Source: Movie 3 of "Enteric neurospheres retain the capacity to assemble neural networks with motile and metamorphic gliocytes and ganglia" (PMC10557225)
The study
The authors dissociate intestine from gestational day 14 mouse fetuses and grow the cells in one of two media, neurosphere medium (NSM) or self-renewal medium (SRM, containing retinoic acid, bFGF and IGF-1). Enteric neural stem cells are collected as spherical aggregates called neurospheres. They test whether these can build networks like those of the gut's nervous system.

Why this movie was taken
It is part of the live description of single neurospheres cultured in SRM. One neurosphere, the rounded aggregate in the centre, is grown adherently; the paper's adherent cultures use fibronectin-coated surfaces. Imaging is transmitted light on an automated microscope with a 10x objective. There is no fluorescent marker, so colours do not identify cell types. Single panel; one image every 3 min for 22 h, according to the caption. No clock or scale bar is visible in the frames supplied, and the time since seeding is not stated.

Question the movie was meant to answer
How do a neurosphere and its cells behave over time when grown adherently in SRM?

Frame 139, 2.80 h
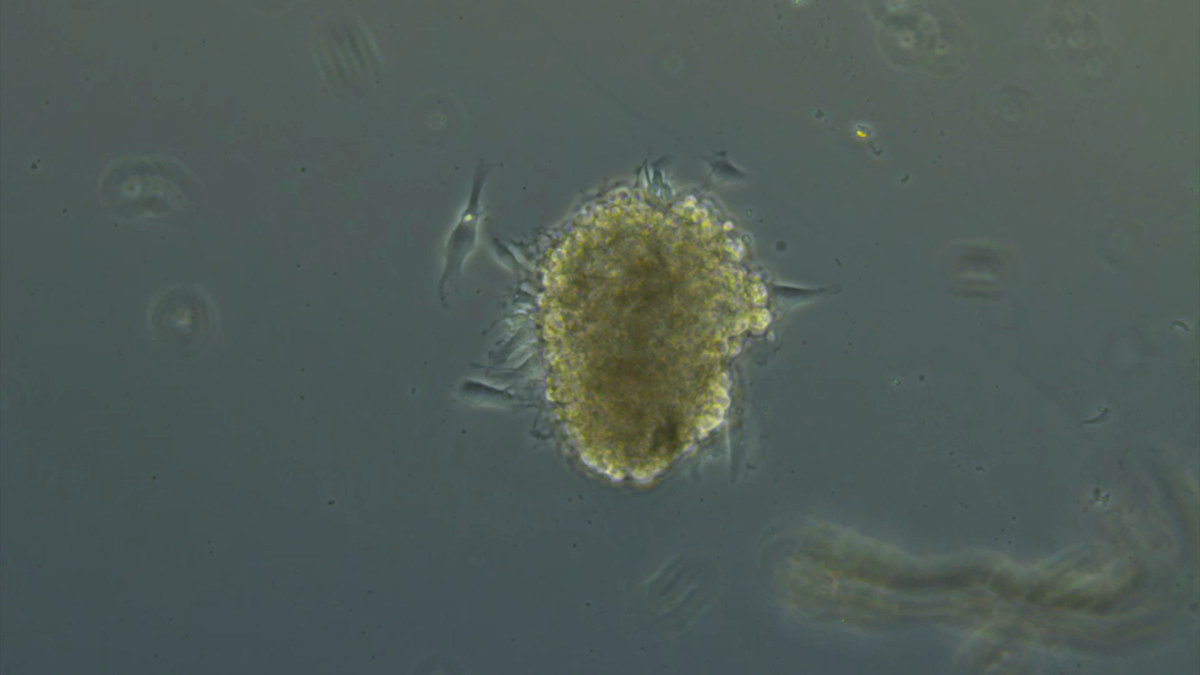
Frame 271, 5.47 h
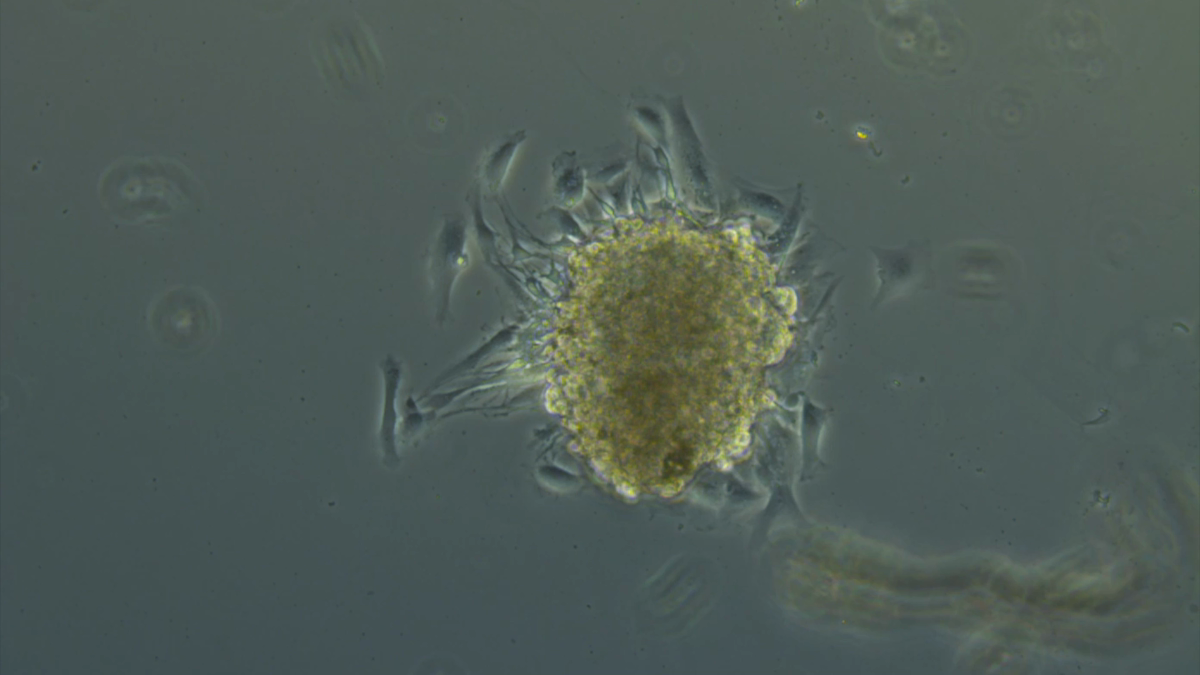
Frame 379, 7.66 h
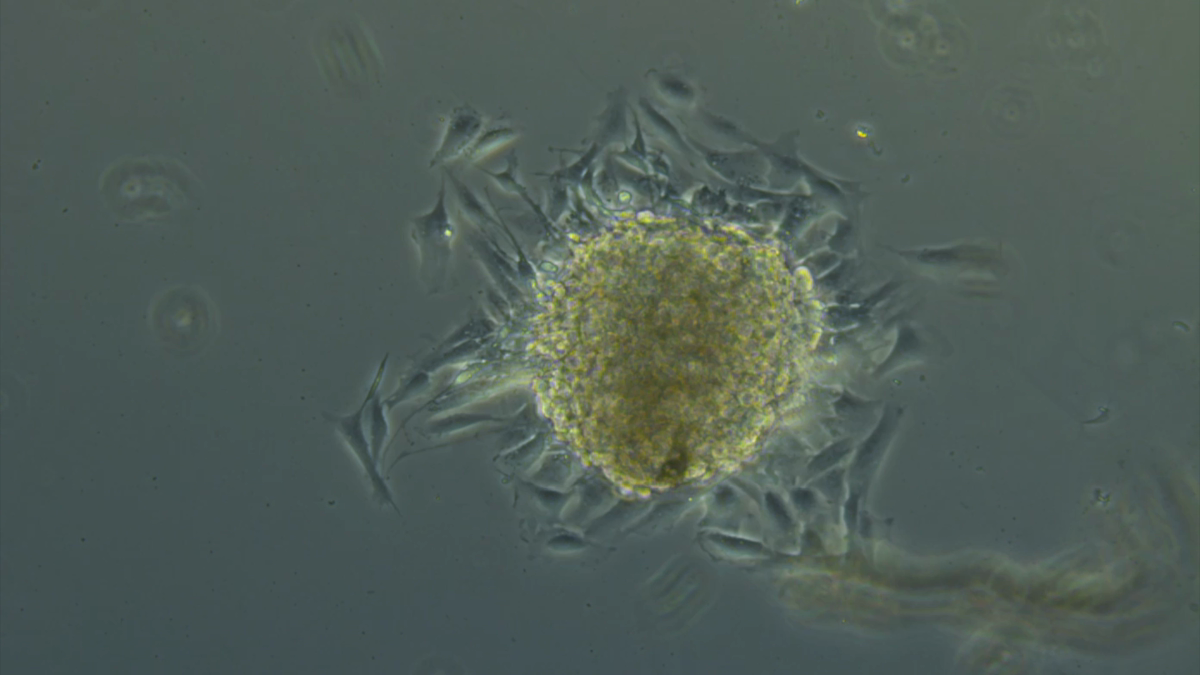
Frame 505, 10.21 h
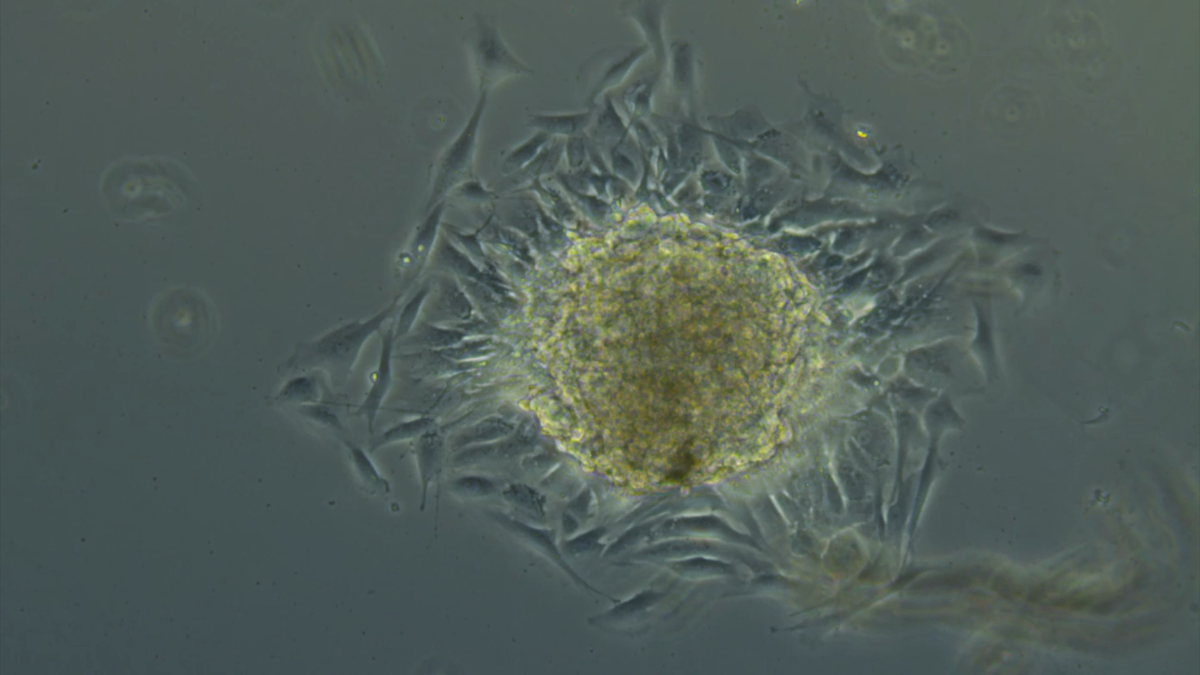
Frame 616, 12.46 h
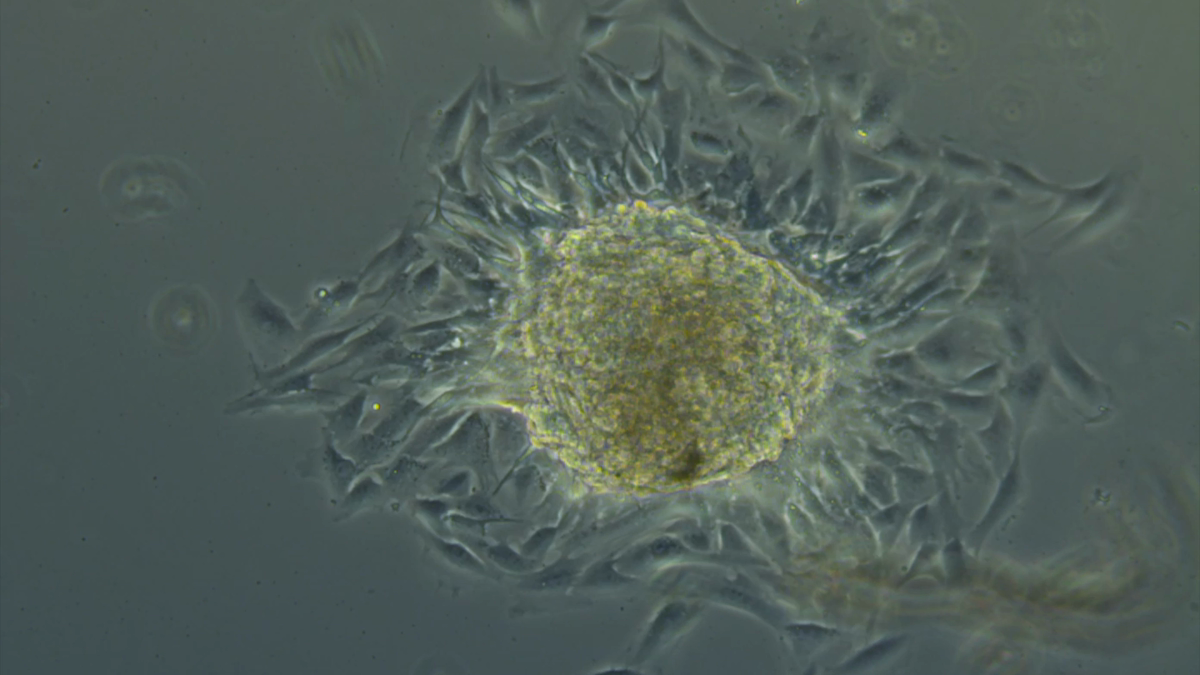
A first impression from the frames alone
A bright inclusion may let the first migrant be followed for about 20 h. Seen: the first spindle carries a small bright spot by about 1.9 h. A similar single spot can be placed near it in almost every later sheet. It drifts outward with the front, then sits on the spindle that bridges the flat leader and the skirt at about 16-18 h, and returns with that spindle by about 19.5 h. A second bright spot nearby seems traceable from about 10 h to 17 h. Inference: if these are engulfed or surface-bound particles, they are natural single-cell tracers in an unlabelled movie. The notes treated the first migrant and the late bridge as separate cells, but they may be the same cell or its descendant. Known: cells often retain engulfed debris for hours, but a particle can also be lost, handed over or split off at division.

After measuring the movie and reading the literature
Migrating gut cell drops debris; neighbour takes it
In one culture, a bright speck of probable debris is carried by the first migrating cell for about 7 hours, left behind and then picked up by a second cell, so the speck can be followed but does not mark one cell.

What cannot be tested comes first: there is no stain, membrane label or z-stack, so the nature of the speck, whether it was ever inside a cell, and the cell types stay open. The other movies do not test it.

The first reader proposed that a bright speck on the first cell to leave the sphere traces that cell for 20 h, and that it may be the late bridging spindle. The speck can be followed, but it does not stay with one cell.

It is there before the migrant moves. During the first hour a small crenated body with a dark rim rests beside the sphere. At about 1-1.6 h a spreading cell appears beneath or around it and the two move off together. The cell carries it until about 8.1 h. From 8.2 to 8.9 h the body lies apart, moving 5 px net over most of that time. A neighbour already containing yellow granules takes it by about 9.3 h. This is one closely viewed event, of one.

The first migrant meanwhile travels away, reaching 113 px from the speck at 10.4 h. By eye it curves round to become the flat leader. The neighbour, still showing its own small granule to about 15.8 h, runs into the bridge. So the bridge is probably two cells meeting again, and the reader's own refutation test is met. Because leader and speck come within about 30 px at 14-16 h, a further exchange there is not excluded.

The tracking evidence is mixed. One global-path tracker matches 26 separate readings to 1.4 px; another, with looser settings, failed. Six of eight greedy trackers leave the path at frame 461, where speck and granule touch. All kept frames through that interval show both objects, the brighter one outermost. A ring-darkness test of release was uninformative. The release itself precedes the ambiguous interval and does not depend on it.

A second speck, tracked from 9.1 to 22 h, also leaves its spindle and moves with another cell at about 12-13.5 h, seen in sampled frames. That makes 2 of 2 specks followed, in one culture, chosen by the reader and not by survey.

The best explanation is debris, probably from a dead cell, held on or loosely within its carriers. The source passages and Fig 4 report radial migration and raised apoptosis, and nothing on debris. Cultured astrocytes are known to collect corpses and pass aggregates on. What remains is a modest enteric example and a warning: bright specks in unlabelled movies are poor lineage markers unless every transfer is watched.

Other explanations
1. One cell keeps the inclusion and becomes the bridge (the reader's reading). For: one continuous speck; leader and speck come near again at 14-16 h. Against: the first migrant is seen elsewhere without it from about 8.7 h. 0.04.
2. The bridge is a daughter of the first migrant. Against: the recipient is already separate, with its own granules, at frame 403, before release; no rounding or division of the first migrant in the frames viewed, which were sampled. 0.03.
3. Tracker swap to the second cell's own granule at frame 461. For: 6 of 8 greedy settings. Against: both objects visible through frames 453-483. If true, the later positions belong to the granule, but the release at 8.2-8.9 h still stands. 0.05.
4. The speck passes back to the leader at 14-16 h, so the bridge changes hands again. For: they touch or nearly touch. Against: the small granule stays beside the speck to frame 781. 0.1.
5. Live small cell or motile cytoplast (crenated outline). Against: almost no displacement when no cell holds it. 0.15.
6. Inert culture particle. Cannot be separated without stain. 0.2.
7. Full phagocytosis, then expulsion and a second uptake. Looks perinuclear at times, at the edge with its own rim at others. Not excluded; 0.3.
Rivals 5 and 6 concern the body's nature, 7 its position; they do not compete with 1-4.

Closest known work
Nearest, opened (passages): PMC10276914. Human iPSC-derived astrocytes engulf dead neurons and, in time-lapse, pass fluorescent tau aggregates to one another by membrane contact or nanotubes. Same: glial-type cells pass on material. Differs: labelled aggregates, direct contact; here an unlabelled body lies free between carriers. What is left as new: one closely viewed release, free interval and take-over by cells leaving a mouse enteric neurosphere.
Opened (passages): PMC3312890. Mouse cortical stem-cell-derived astrocytes gather, engulf and store whole corpses in time-lapse. Differs: those astrocytes did not migrate; no drop and take-over in the passages read.
Not opened, abstracts only: PMC9592609, PMC11390485 (non-professional clearance of dead cells).
Searches on neural crest and enteric glial phagocytosis returned no enteric neurosphere case; title and abstract search is limited, so absence is weak evidence.

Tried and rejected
First tracker (local maximum) drifted onto halos after about frame 471. Second global-path run failed from frame 65. First seed for the second speck was misplaced and ended on the first speck, corrected; backward tracking of the second speck failed before frame 427. Ring darkness did not tell on-cell from off-cell. First full greedy run ran out of memory. The bridge as the same cell or a descendant: rejected. Repeats in Movies 2, 4 and 5 not properly testable. Not done: a survey of all specks, and automatic segmentation of the first migrant (its positions are hand-read).

